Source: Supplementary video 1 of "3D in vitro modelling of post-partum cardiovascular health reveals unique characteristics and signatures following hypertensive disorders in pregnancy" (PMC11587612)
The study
The authors build human cardiac spheroids from iPSC-derived cardiomyocytes, coronary artery endothelial cells and cardiac fibroblasts (2:1:1), embed them in collagen type 1 hydrogel, and expose them for 96 h to 10% plasma taken from women five years after a normotensive pregnancy, gestational hypertension or preeclampsia.

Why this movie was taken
It belongs to the contractile activity assay, which measures contraction frequency and fractional shortening (% difference between contracted and relaxed spheroid diameter). One spheroid is filmed after plasma treatment on a Nikon Ti2-E widefield microscope. By the order in the text this is the preeclampsia-plasma spheroid, but no label in the frames confirms the group. Single greyscale transmitted-light panel with no fluorescent marker; the large dark round body is the spheroid. The paper says each spheroid was recorded for 30 s; the frame interval is not given and no clock or scale bar is visible. Many frames are repeats (157 frames, about 42 distinct).

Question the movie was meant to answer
Does the spheroid change in size or shape during the recording, and if so how often, how regularly and by how much?

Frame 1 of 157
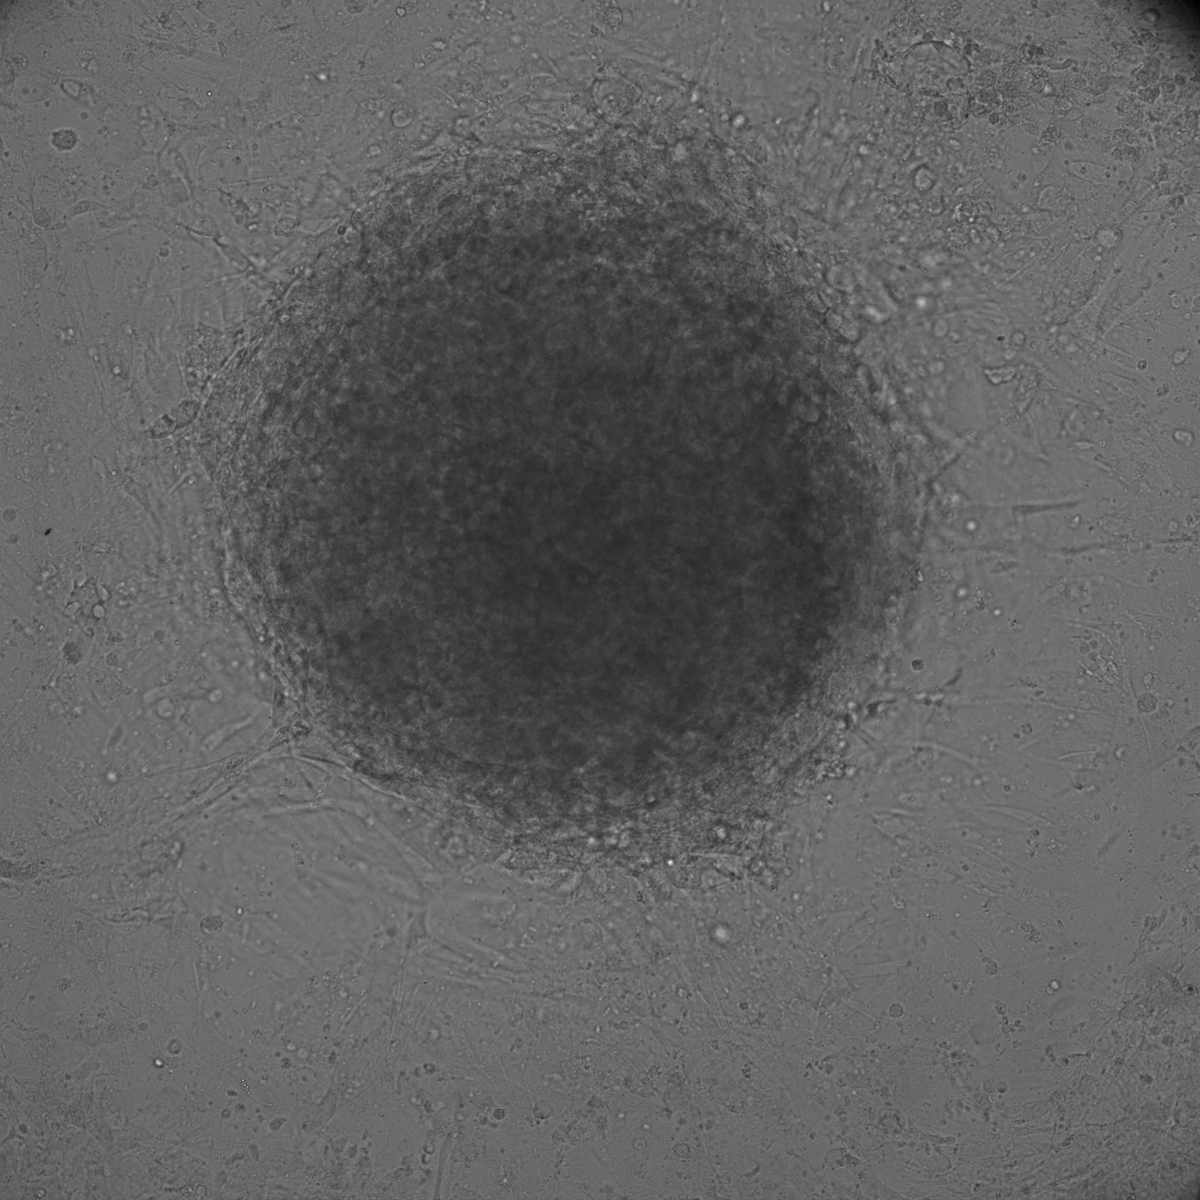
Cardiomyocytes, coronary endothelial cells and cardiac fibroblasts have packed into one cardiac microtissue, so dense that its core blocks most of the transmitted light. Its thinner rim lets individual rounded and flattened cells show. Spindle-shaped cells and fine processes extend from the rim into the surroundings, some in bundles; these are probably fibroblasts that have invaded the collagen during culture, though without markers endothelial cells cannot be excluded. They anchor the spheroid to the matrix, which may load each contraction and spring it back.

In iPSC-derived cardiomyocytes generally, spontaneous depolarisation opens L-type calcium channels, calcium release from the sarcoplasmic reticulum amplifies the signal, and sarcomeres shorten until calcium is pumped away. Gap junctions spread the impulse, so a well-coupled spheroid twitches as a unit. Fibroblasts and endothelial cells do not generate the beat, but they can alter it through stiffness, coupling and paracrine signals such as nitric oxide and endothelin-1. The assay asks whether beat rate and fractional shortening still look normal after 96 h in patient plasma, here possibly from the preeclampsia group.

The spheroid is intact and nearly round, with scattered round bodies nearby that may be shed or dying cells. One frame cannot tell whether the muscle is relaxed, contracted or beating at all; this outline is only the reference.

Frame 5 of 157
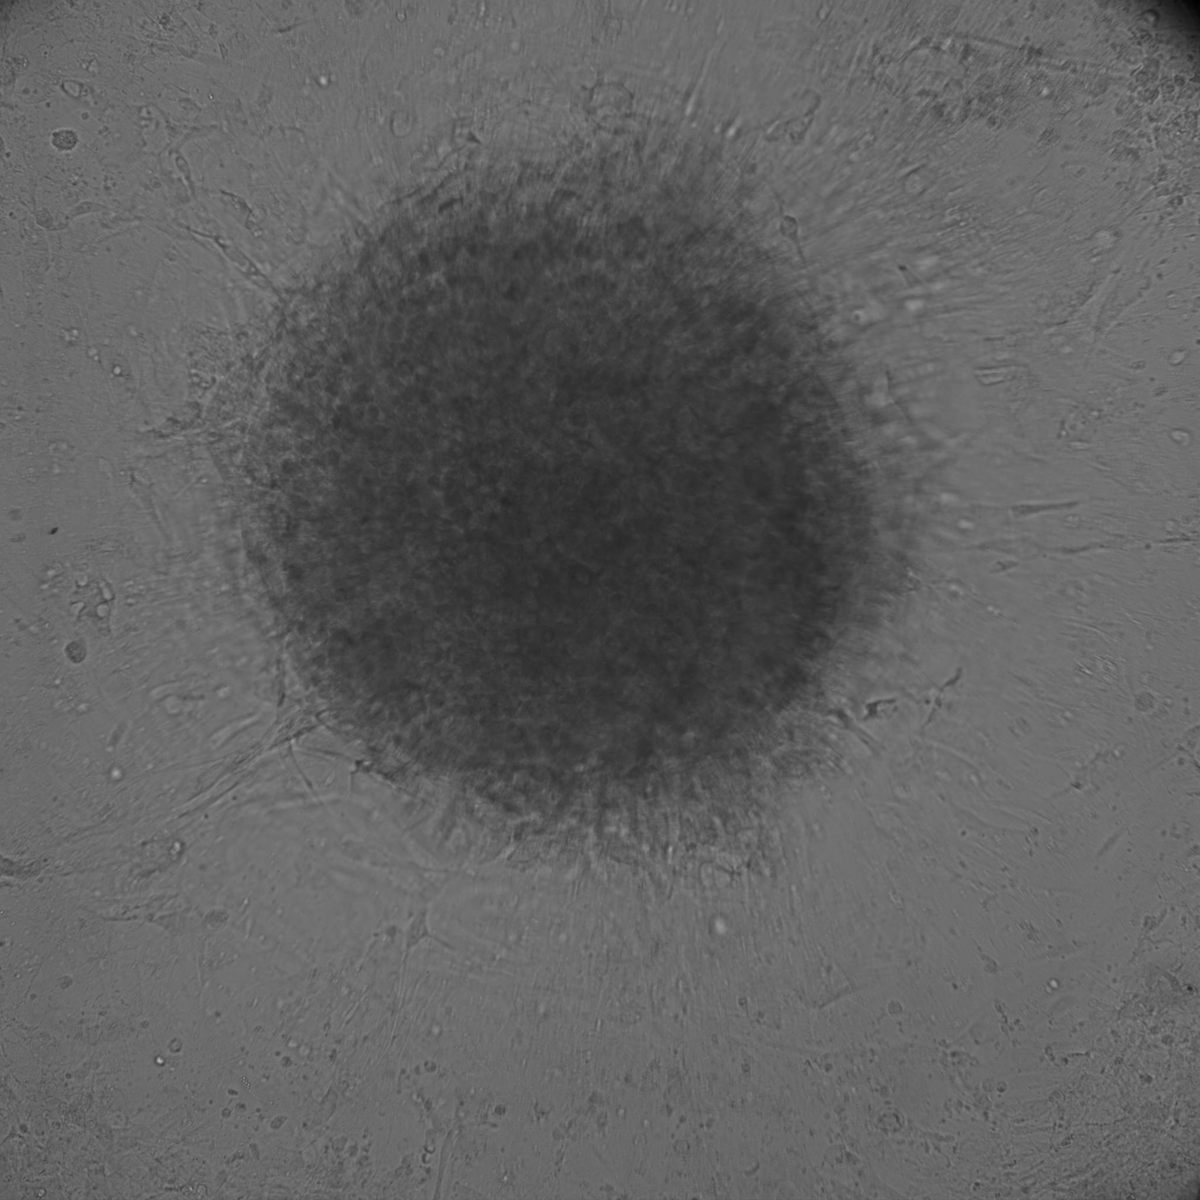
The cardiomyocytes fire together and the spheroid contracts, so this one is beating. After no visible movement through frame 4, by frame 5 the rim has drawn inward and the dense body looks slightly smaller. Cells around the whole edge smear into radial streaks, meaning they moved within a single exposure. A stage jolt would streak everything one way; here the streaks point toward the spheroid's centre. Movement on all sides at once suggests a well-coupled impulse, probably carried by gap junctions, with calcium-triggered sarcomere shortening behind it.

The pull also reaches the matrix: bodies beside the spheroid shift inward and nearby material streaks, and smaller inward shifts extend across most of the view, supporting mechanical attachment to the collagen. The first outline was therefore probably the relaxed state. The smear hides the contracted edge, so this frame cannot give a reliable fractional shortening, and one twitch says nothing about rate or regularity.

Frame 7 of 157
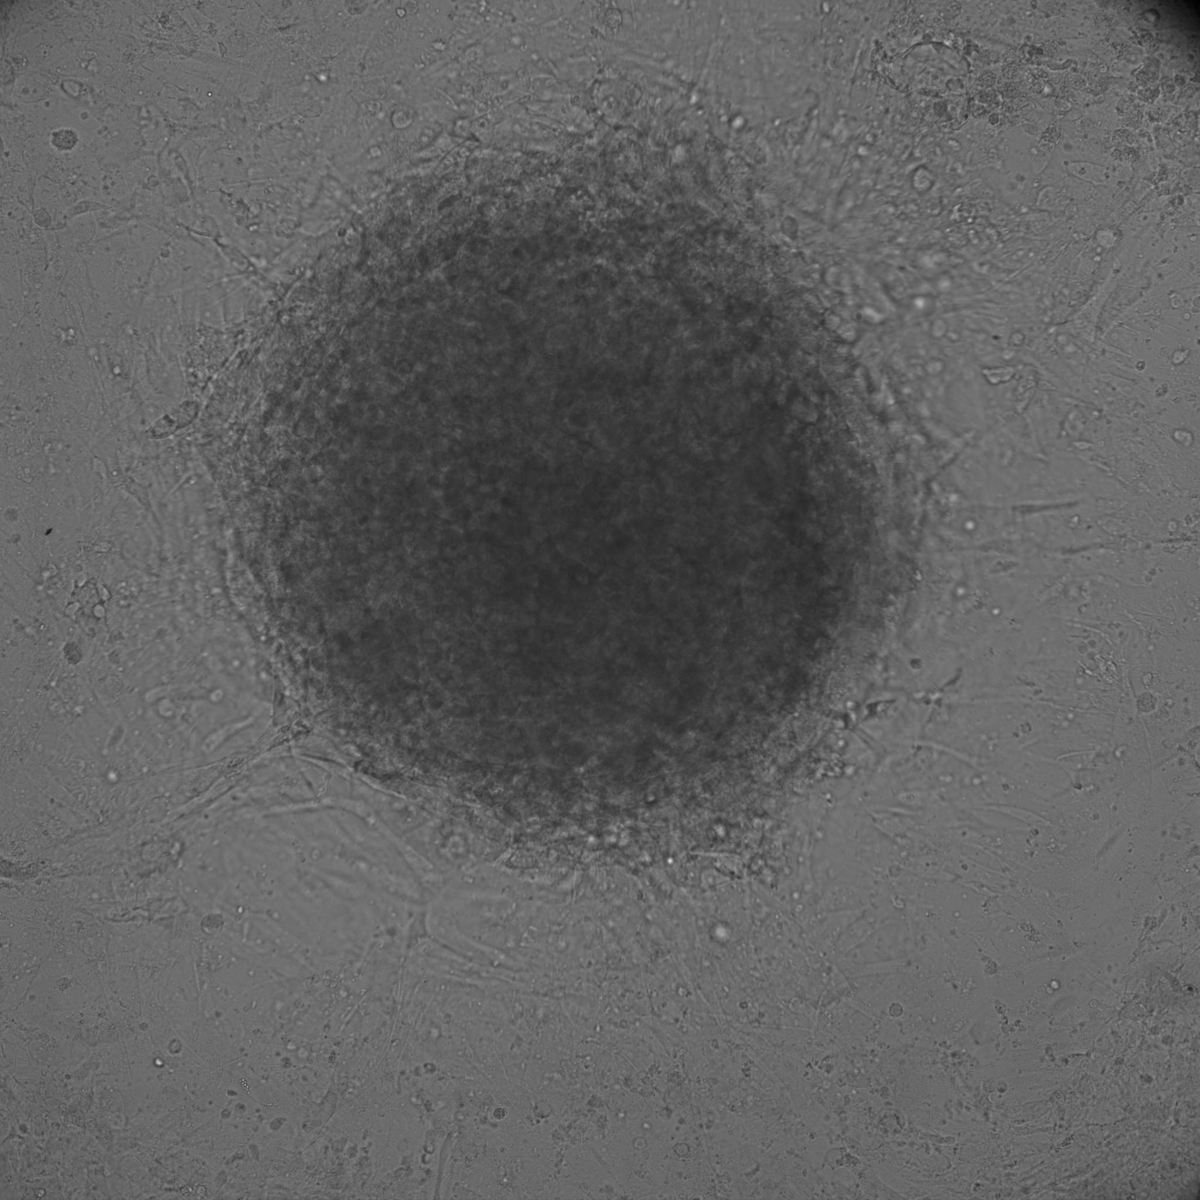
The cardiomyocytes relax and the spheroid re-expands, bringing the first visible twitch close to its end. In frame 6 the tissue is still drawn in but the streaks are shorter, so it was moving more slowly, probably just leaving peak shortening. By frame 7 the rim has spread outward again and its individual cells are sharp around much of the edge. The rim still sits slightly inside its resting position, so a small last part of the recoil remains.

In cardiomyocytes generally, SERCA returns calcium to the sarcoplasmic reticulum, the sodium-calcium exchanger expels some, and cross-bridges detach. Stored elastic strain then probably pushes the tissue back out, helped by stretched collagen: bodies beside the spheroid shift away from it along with the rim, supporting mechanical coupling to the matrix.

Frame 6 is a better contracted reference than the smeared frame 5. The slight smear still left along the rim fits relaxation in progress. Without a frame interval, neither relaxation speed nor beat rate can be judged.

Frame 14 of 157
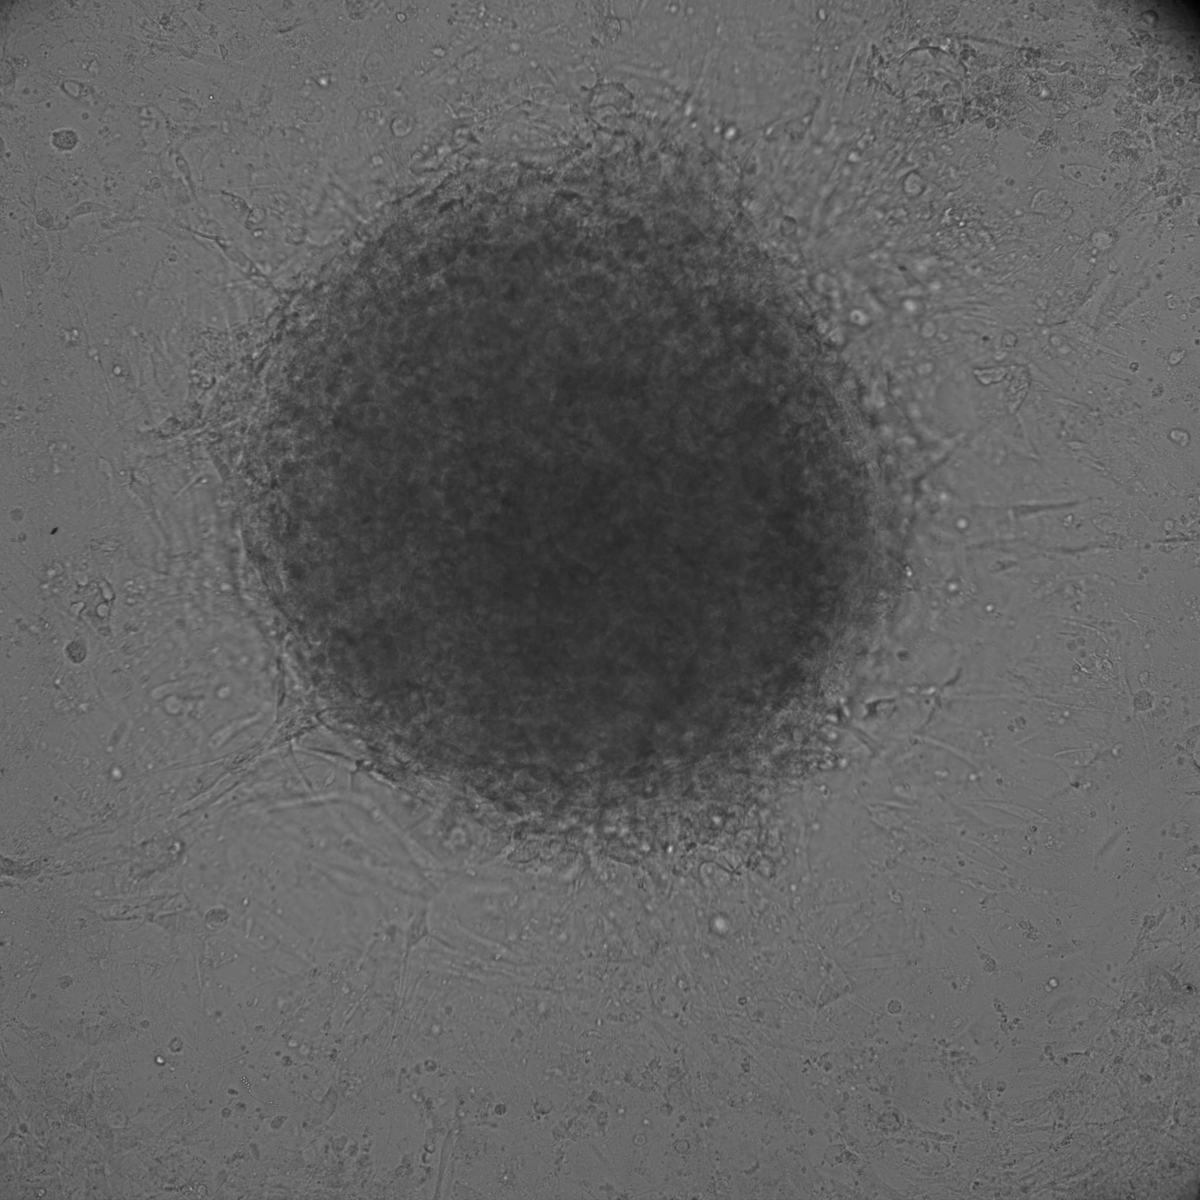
The cardiomyocytes rest, then fire again, so the spheroid beats repeatedly. Through frame 12 it stays expanded, finishing only a very slight outward recoil, with no visible partial twitches or local flutter. In frame 13 the rim smears while the core keeps its texture, as expected when cells shorten toward a common centre and displacement adds up outward. By frame 14 the rim is drawn in on all sides and its cells are mostly sharp again, so shortening has probably reached or neared its peak, where movement briefly stops. This is a better contracted reference than frame 6: the rim has moved inward by about 3% of the spheroid's radius.

Bodies beside the spheroid shift inward almost as far as the rim, and the movement fades with distance, reaching less than half that amount near the edge of the view, again indicating pull through the matrix. The long rest probably reflects slow pacemaker-like depolarisation after calcium clearance, common in iPSC-derived cardiomyocytes. Contractions begin about eight frames apart, but one interval cannot show regularity, and without a frame time it gives no firm rate.

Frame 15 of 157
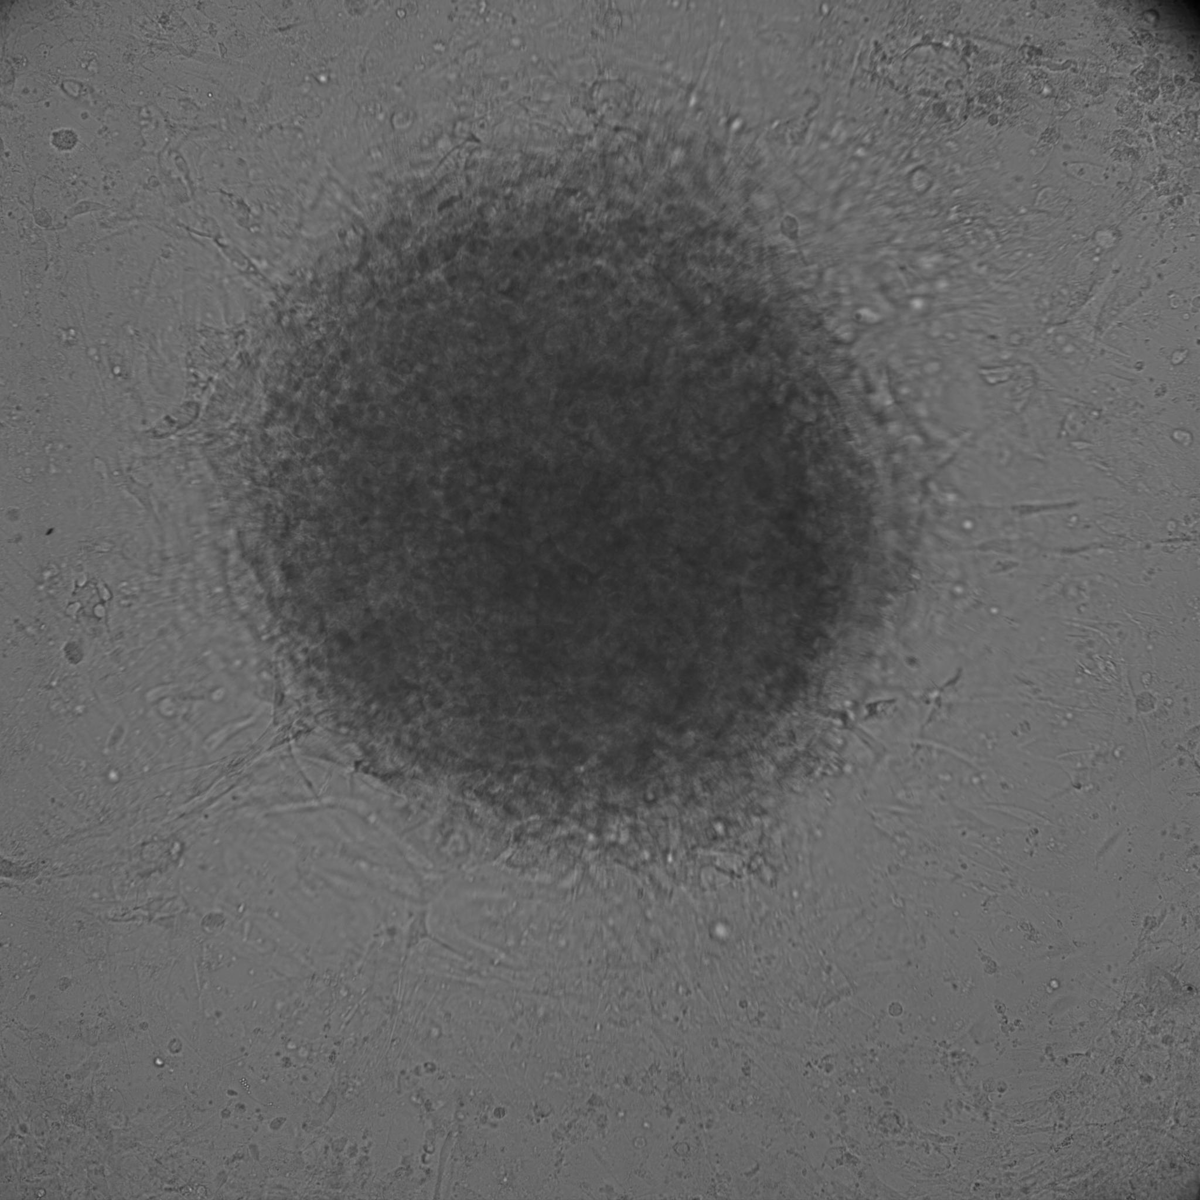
The cardiomyocytes are now relaxing, and the second twitch is reversing quickly, with about three quarters of the inward travel already undone. The rim cells that were sharp in frame 14 smear into radial streaks again, but this time bodies beside the spheroid move away from it, so the tissue is re-expanding rather than shortening further. This supports frame 14 as a near-peak contracted reference.

The core keeps its position and texture while the rim moves most, as expected when cells throughout the tissue lengthen around a nearly fixed centre. Outward movement on all sides suggests that relaxation, like contraction, is well coordinated. Falling calcium and cross-bridge detachment probably release the tension, letting stretched matrix and compressed tissue recoil.

Bodies well beyond the rim also shift outward, so the matrix there springs back with the tissue. The smeared edge means re-expansion is still under way, so this frame suits neither the relaxed nor the contracted diameter measurement.

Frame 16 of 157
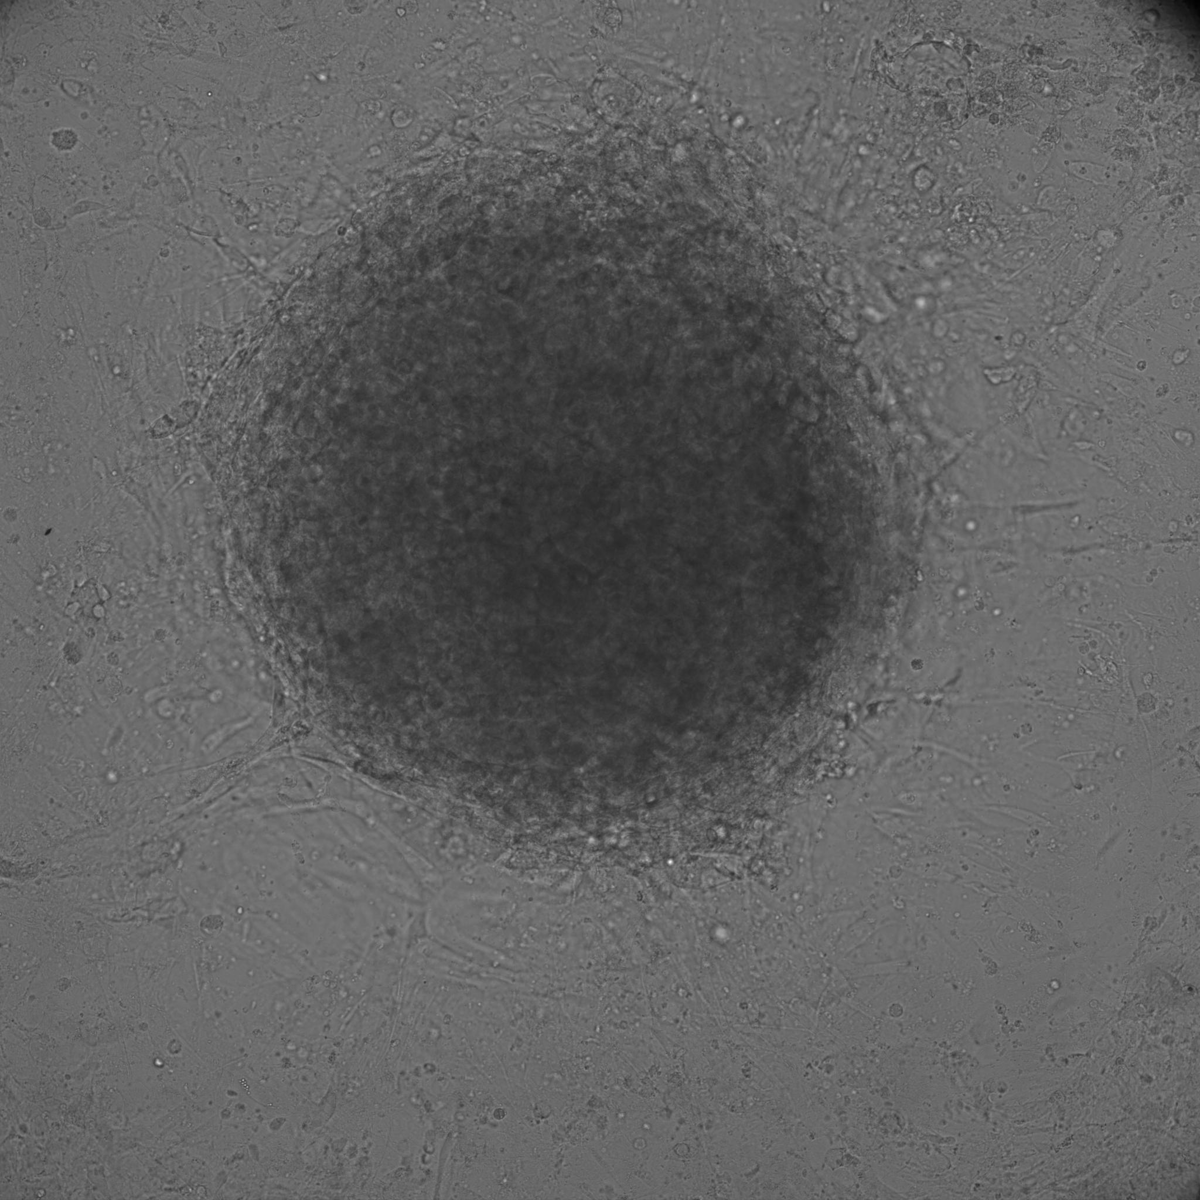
The cardiomyocytes have largely finished relaxing, and the spheroid has returned to an expanded state, completing nearly all of the second visible twitch. Rim cells that were streaked in frame 15 are now individually sharp around the edge, and the rim has spread outward on all sides. Bodies beside the spheroid have moved farther out, and distant ones by less, so the matrix recoils with the tissue.

The rim cells come nearly to rest together, with no obvious region left contracted, which argues against a large poorly coupled or delayed patch. Underneath, calcium has probably fallen enough for most cross-bridges to detach. About a twentieth of the twitch's travel remains, spread around the rim, so slow residual recoil is probably still going on.

Frames 14 and 16 give a usable contracted–relaxed pair for fractional shortening, which would be underestimated only slightly. This twitch spans about one frame more than the first, but sparse sampling could explain that, so it does not show slower relaxation.

